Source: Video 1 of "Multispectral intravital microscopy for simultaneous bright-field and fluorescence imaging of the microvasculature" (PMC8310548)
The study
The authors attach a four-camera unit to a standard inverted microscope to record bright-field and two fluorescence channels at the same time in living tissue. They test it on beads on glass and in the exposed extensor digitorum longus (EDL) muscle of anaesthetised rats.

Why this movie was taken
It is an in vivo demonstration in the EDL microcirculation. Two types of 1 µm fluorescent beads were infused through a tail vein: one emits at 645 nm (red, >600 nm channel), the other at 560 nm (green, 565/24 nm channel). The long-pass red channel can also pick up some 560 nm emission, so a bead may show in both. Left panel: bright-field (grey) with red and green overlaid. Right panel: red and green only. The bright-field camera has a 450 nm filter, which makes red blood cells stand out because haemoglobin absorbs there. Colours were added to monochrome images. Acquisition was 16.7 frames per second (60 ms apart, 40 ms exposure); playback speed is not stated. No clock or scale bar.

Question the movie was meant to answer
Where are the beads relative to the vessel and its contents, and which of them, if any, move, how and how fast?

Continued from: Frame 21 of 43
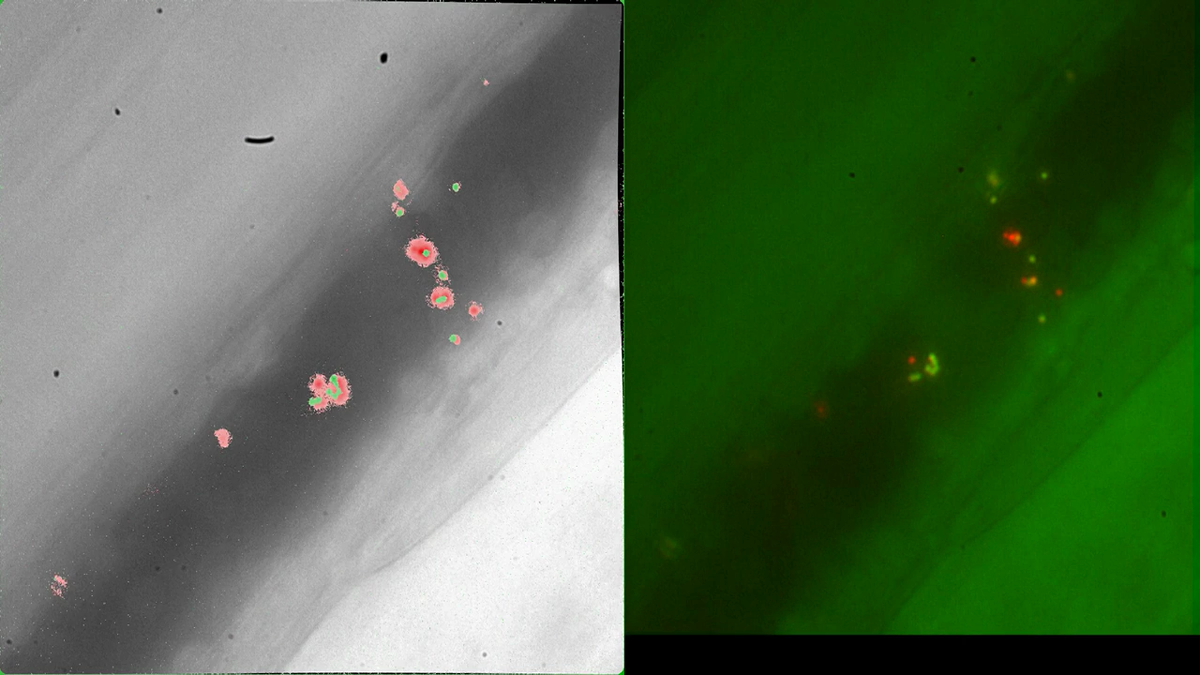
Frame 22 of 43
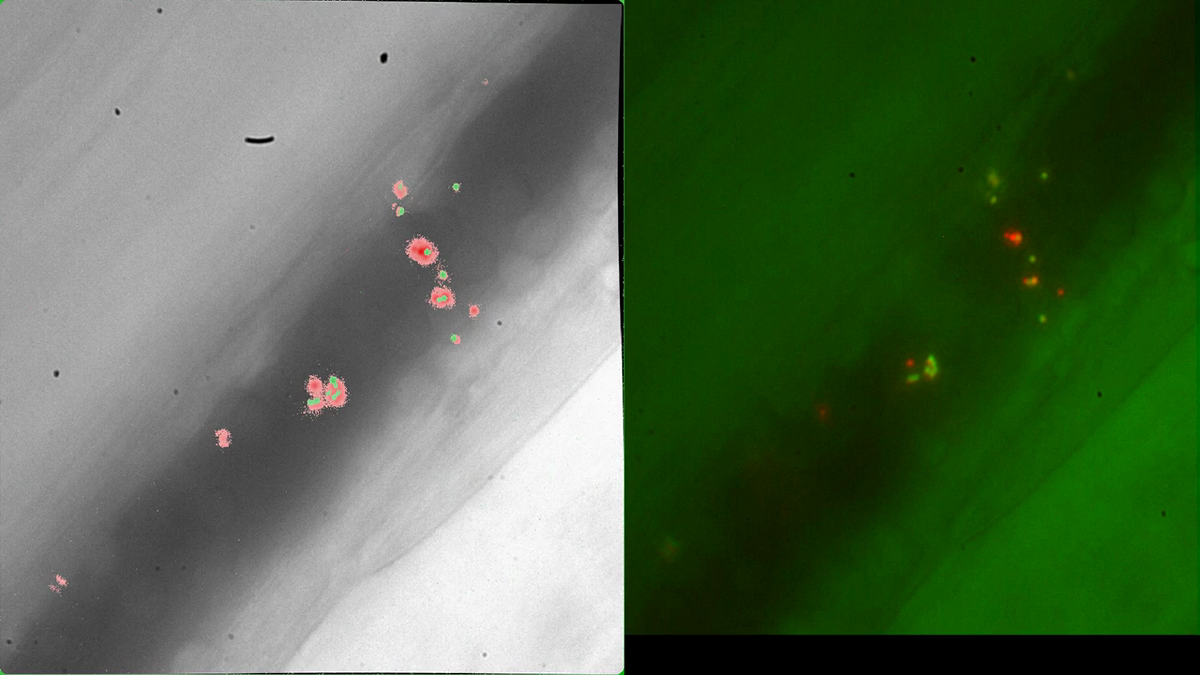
The bead group has not fully stopped: it creeps a little farther down the vessel as a unit, while the held beads upstream and the bead farther downstream keep their positions. The step is about a tenth of the group's width, far below the recent surge and much like the steps of the pale cells along the walls.

The probable 645 nm bead and the neighbouring 560 nm signals shift by nearly the same amount in the same direction, and the arrangement shows no clear rotation. Separate beads at different depths would usually drift apart in sheared flow, so this favours a shared carrier, although very slow, nearly uniform flow could do the same over 60 ms.

The 560 nm signals sit in a short arc with a separate elongated spot, perhaps several beads in an aggregate or on one leukocyte. Creep at the neighbouring cells' pace fits a carrier dragging along the endothelium, though weak flow remains possible.

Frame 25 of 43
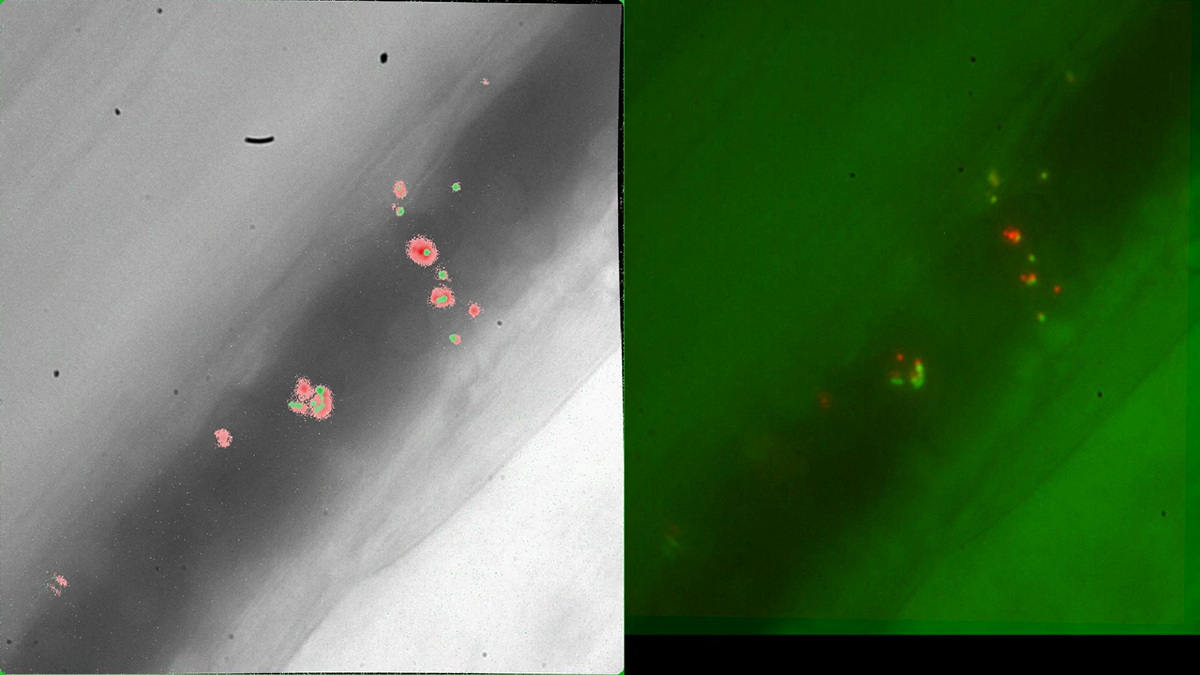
The bead group keeps creeping down the vessel without a surge or a full stop, covering about a third of its own width in 180 ms (at 60 ms per frame), while the held beads and the one just ahead of it stay fixed. Most pale cells along the walls creep at much the same rate.

The group is now also turning slightly. Its 560 nm pattern swings by about 15° while the spacing stays nearly constant, and the probable 645 nm bead shifts in the same sense. My note of no clear rotation covered too short a step. Because the 560 nm signals share a camera, channel offset cannot explain their change.

Turning with little change in spacing strengthens the case for one aggregate, or a leukocyte carrying beads, being turned by sheared plasma or dragging along the endothelium.

The near-wall cell that jumped in the fluorescence panel during the group's last surge makes the same jump in the bright-field only now. The bright-field image evidently runs about four frames late, so beads in the overlay must not be placed on the cell drawn beneath them at the same moment.

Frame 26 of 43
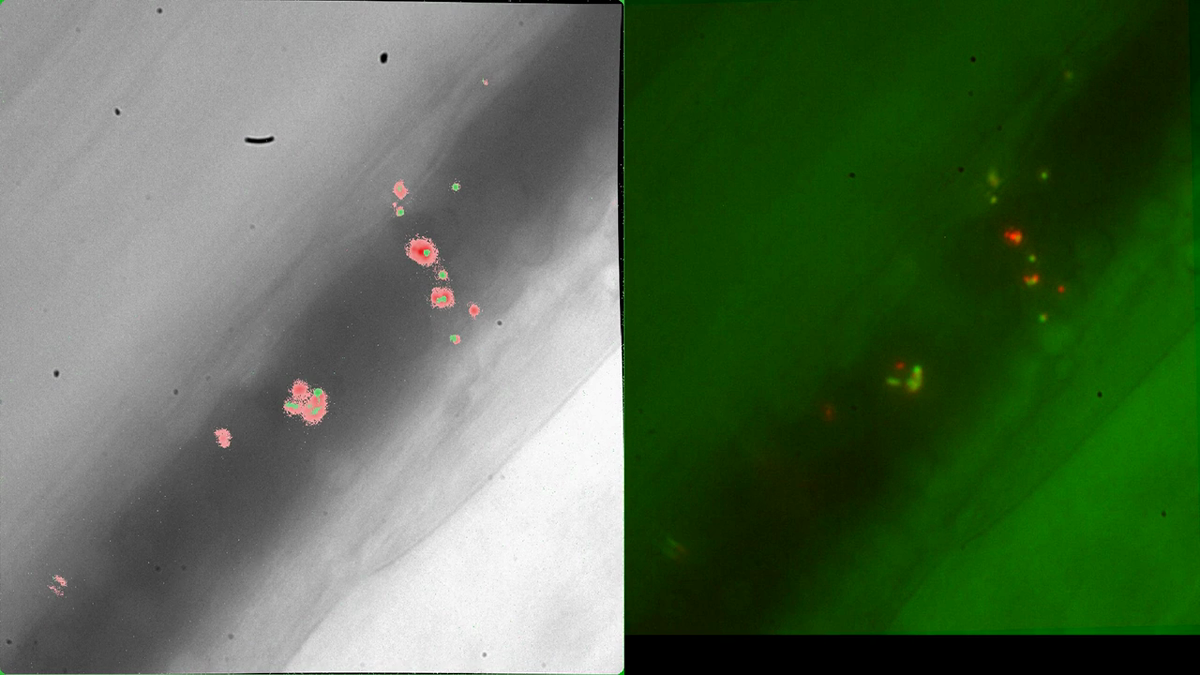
The bead group is still creeping down the vessel while the held beads upstream and the one just ahead of it stay fixed, and no new surge has begun. The step is about a seventh of the group's width, within the range of the pale cells' own steps along the walls.

Its parts move almost as one. The probable 645 nm bead, the elongated 560 nm signal and the other 560 nm spots advance together, and both channels turn by only about 5°, near the limit of their flickering outlines, with almost unchanged spacing. The >600 nm lobe beneath the upper 560 nm spot appears to swing farther downstream, but the camera-timing offset can exaggerate that lead.

This fits the slow turning continuing in one cohesive aggregate or bead-carrying cell. Beads at different depths in sheared plasma could mimic it over one step, but would not be expected to hold their spacing for long.

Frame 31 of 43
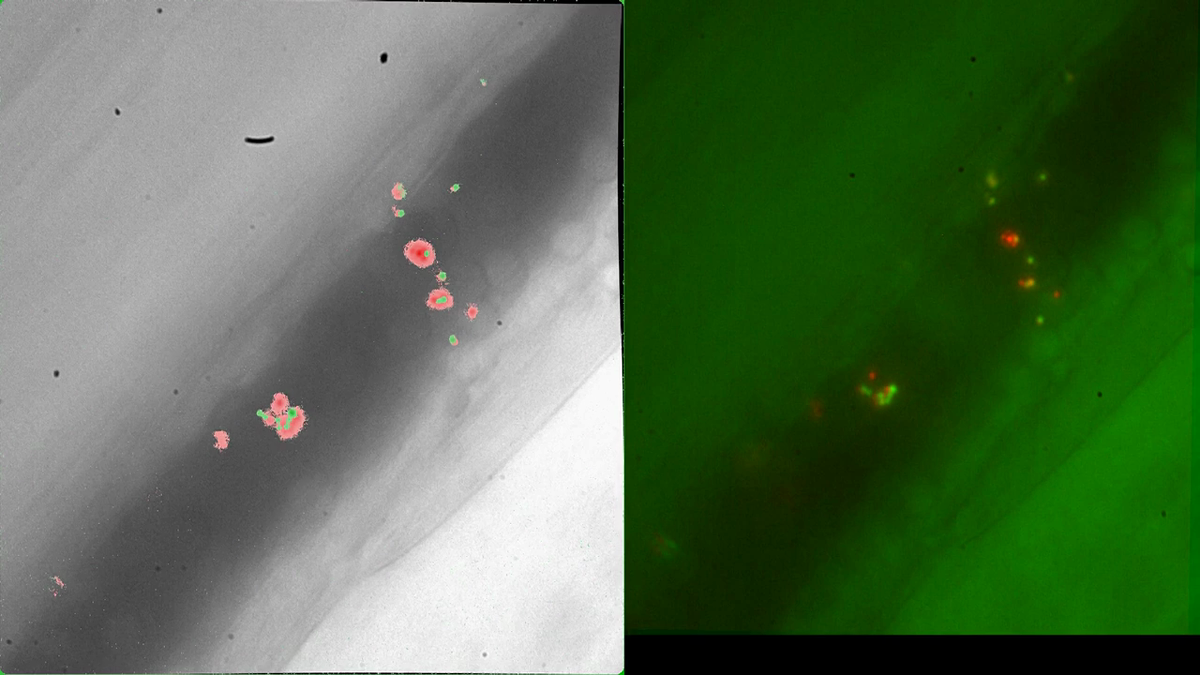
The bead group keeps moving slowly down the vessel while turning, almost as one piece. Over about 300 ms (at 60 ms per frame) it advances roughly two-thirds of its own width without a surge, and the last step is the smallest. The beads upstream and the one just ahead stay held, apart from a tiny shift shared by all of them, probably tissue motion. Pale cells along both walls creep on at a similar pace, so the group behaves like one of them.

The 560 nm pattern swings about 25° at nearly constant spacing, and the >600 nm signals turn in the same sense, as a coherent aggregate or a cell carrying beads would.

The side facing mid-vessel moves ahead of the side facing the nearer wall, as sheared plasma would produce. Rolling along that wall without slipping should give considerably more turning for this distance, so shear-driven drift or slipping contact fits better. Rolling on a wall above or below remains possible.

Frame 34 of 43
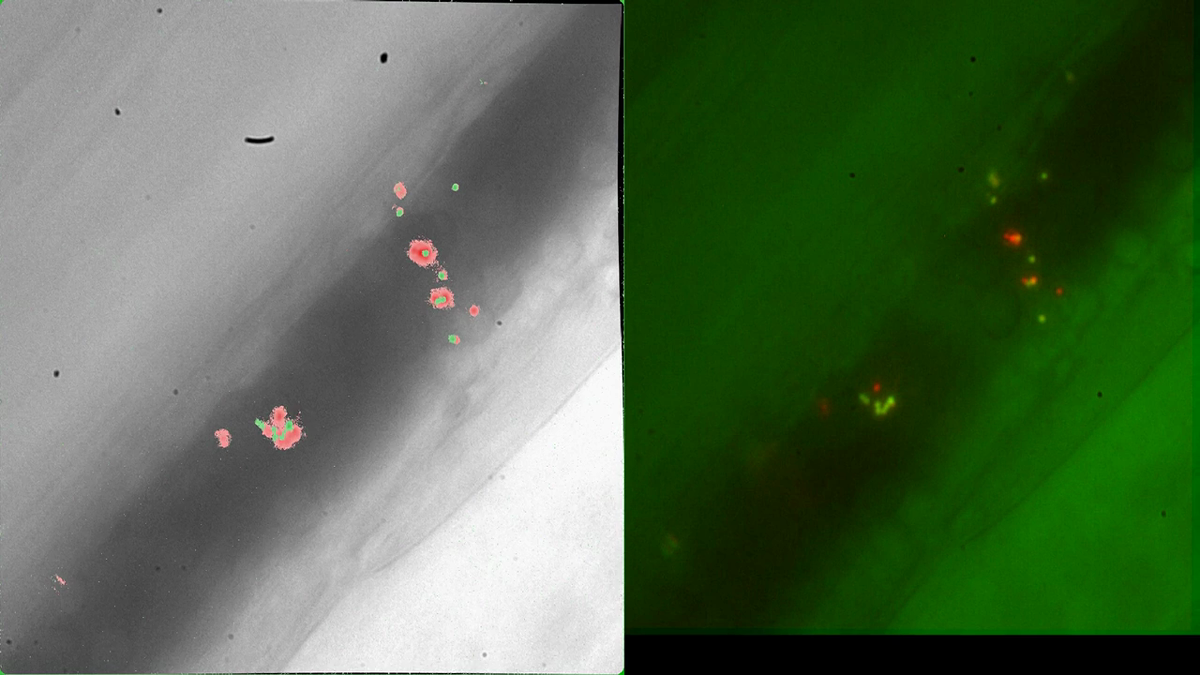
The bead group is picking up speed slightly as it moves down the vessel. Its first step was barely more than flicker, but the next two were clearly larger, and it has covered about 30% of its width in roughly 180 ms. The beads upstream and the one ahead stay held, so either drag on this group is rising or its grip is loosening. The pale cells around it keep a steady creep in these frames, so nothing here shows a rhythmic pulse of flow such as breathing might give.

The group also drifts obliquely, away from the nearer side wall toward mid-vessel, while turning another 5–10° in the same sense, with its 560 nm spacing nearly unchanged. A coherent aggregate or bead-carrying cell still fits. The inward drift further weakens rolling along that side wall, but attachment above or below the lumen remains possible.

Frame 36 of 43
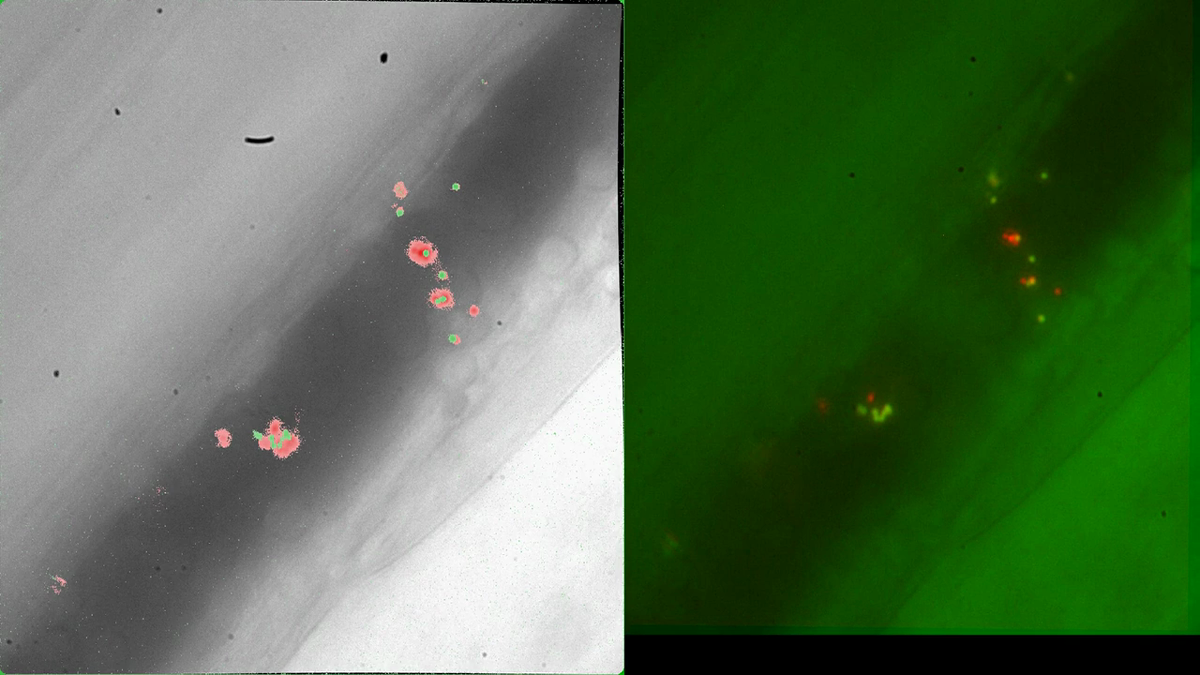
The bead group is still travelling down the vessel a little faster than in its slowest recent steps, but without a surge. It covers about a quarter of its width in roughly 120 ms (at 60 ms per frame), in two similar steps, while the beads upstream and the one ahead stay held. Some drag on the group therefore persists. The modest speeding up after frame 31 has not grown into anything like the jumps of frames 17–20.

The 560 nm signals and the probable 645 nm bead turn together by 5–8°, keeping their spacing, so a coherent aggregate or bead-carrying cell still fits. The turn is now slightly backward, opposite to the earlier sense. A body rolling steadily along one wall would not reverse, so this looks more like a wobble while sliding or hanging from a few contacts.

The path again slants away from the wall beside the held bead just ahead, which brings the group to about mid-lumen.

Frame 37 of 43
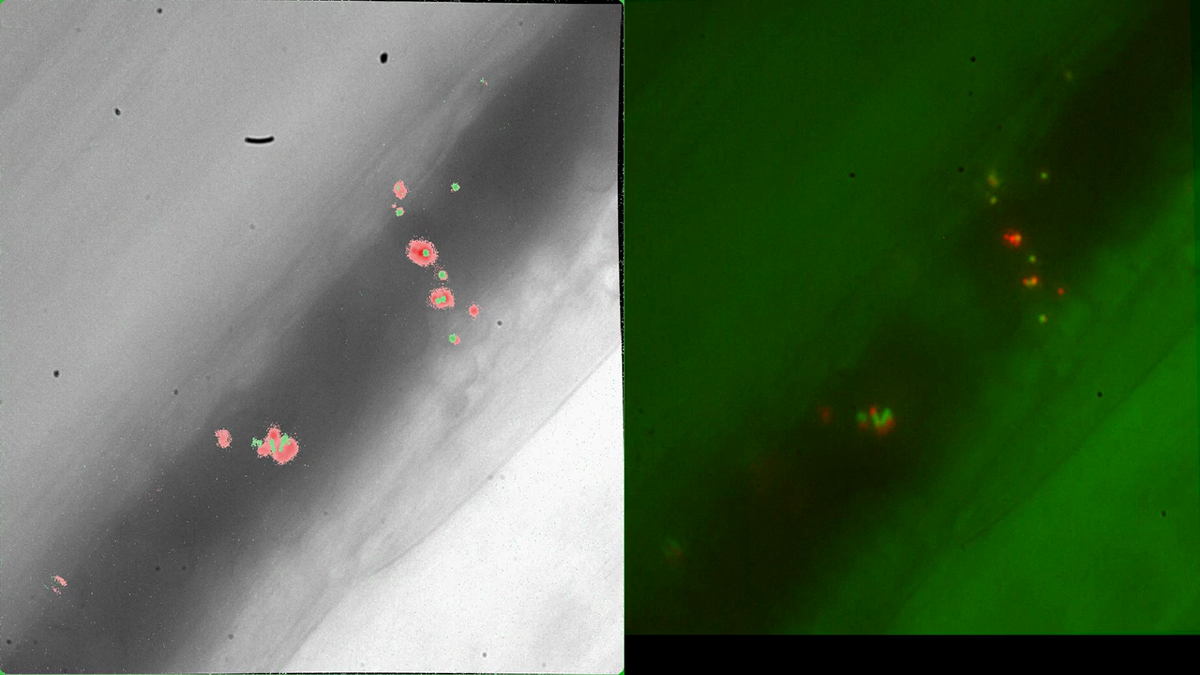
The bead group is still moving down the vessel, covering roughly 15% of its own width in this step. That is similar to or slightly more than each of the last two steps, so drag persists without becoming a surge. The path still slants toward the far side of the lumen, passing the held bead ahead at a distance; along the vessel axis the group is still about three-quarters of its width upstream of that bead. The bead and those upstream do not move, which fits firm adhesion or a position outside the group's stream.

In the fluorescence panel the >600 nm signals jump farther than the 560 nm ones, separating the colocalised signals. The held beads show only a small sideways offset, and both channels advance about equally in the overlay. This is therefore best read as a frame-timing mismatch acting on moving beads, not as 645 nm and 560 nm beads parting. The 560 nm spots keep their spacing, and both channels turn back a few degrees more, so one aggregate or bead-carrying cell wobbling as it slides still fits.

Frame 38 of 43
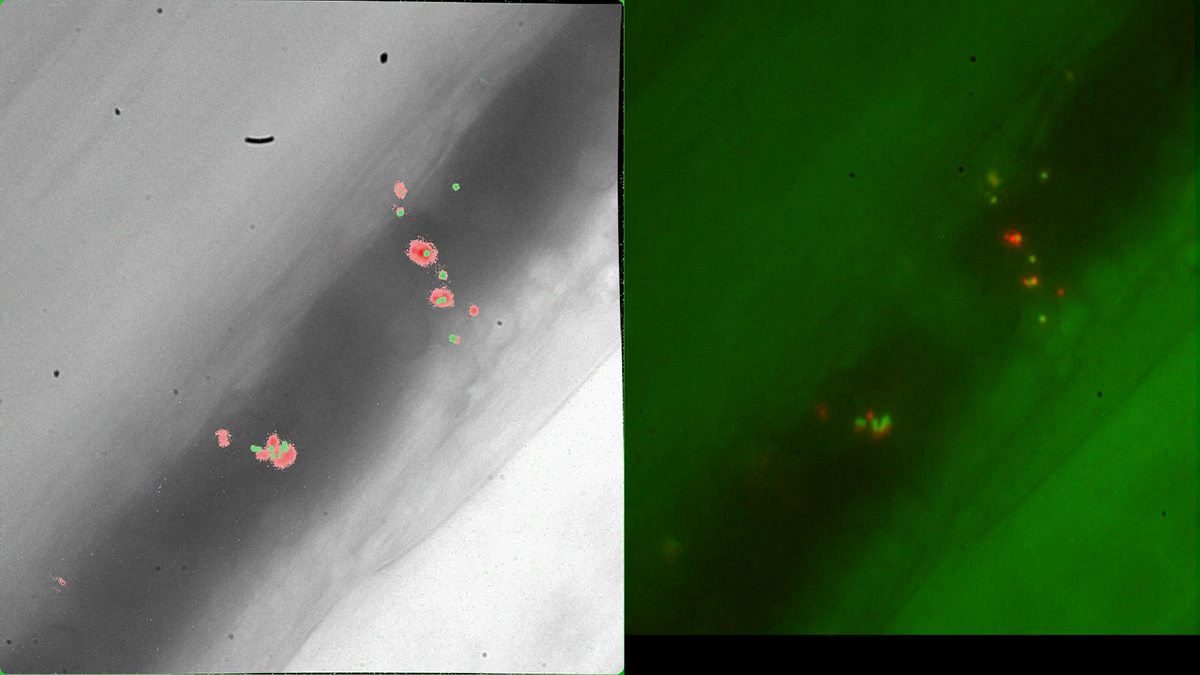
The bead group keeps travelling toward the held bead at much the same rate, without a surge. It covers roughly another 15% of its width, while the bead ahead and those upstream stay fixed. The clearest 560 nm signals and the >600 nm lobes advance nearly together, with any turning too small to separate from flickering outlines, which still fits one aggregate or bead-carrying cell.

The path remains oblique, with a sideways step about two-thirds as large as its step along the vessel. Simple drift along straight streamlines would not do this for several frames. Local flow may be skewed by a bend or a side branch, or the group may be skirting packed red cells or another leukocyte; pale cells do lie in this part of the lumen, but the delayed bright-field cannot show contact.

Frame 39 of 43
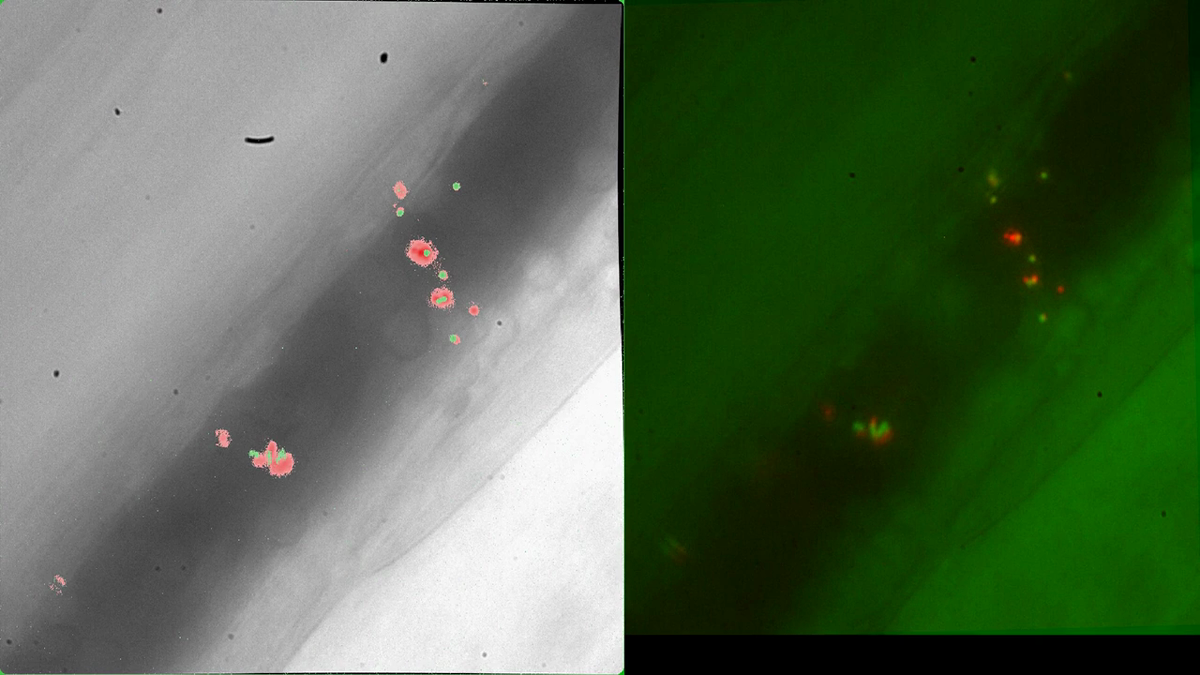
The bead group is still being dragged slowly down the vessel as one unit, covering nearly 20% of its width with no surge or pause. The beads upstream and the one just ahead stay held, so tissue motion cannot explain the step. The two clearest 560 nm signals keep their spacing, and any turning lies within the flicker of their outlines, so a coherent aggregate or bead-carrying cell still fits.

The group again slants across the lumen, but its sideways step is now only about half its step along the vessel. That fits a local skew in flow or a curved contact surface, although one step is weak evidence that the path is straightening.

At 60 ms per frame, this pace is about 3 group widths per second. The group is as wide as the pale cells; if those are leukocytes of roughly 10 µm, that is about 30 µm/s. Leukocytes rolling in venules move at anything from about 2 to 200 µm/s, against more than 1000 µm/s for free flow (PMC8230032), so the pace fits wall contact. The missing scale bar and limited turning leave slow plasma or slipping contact possible.

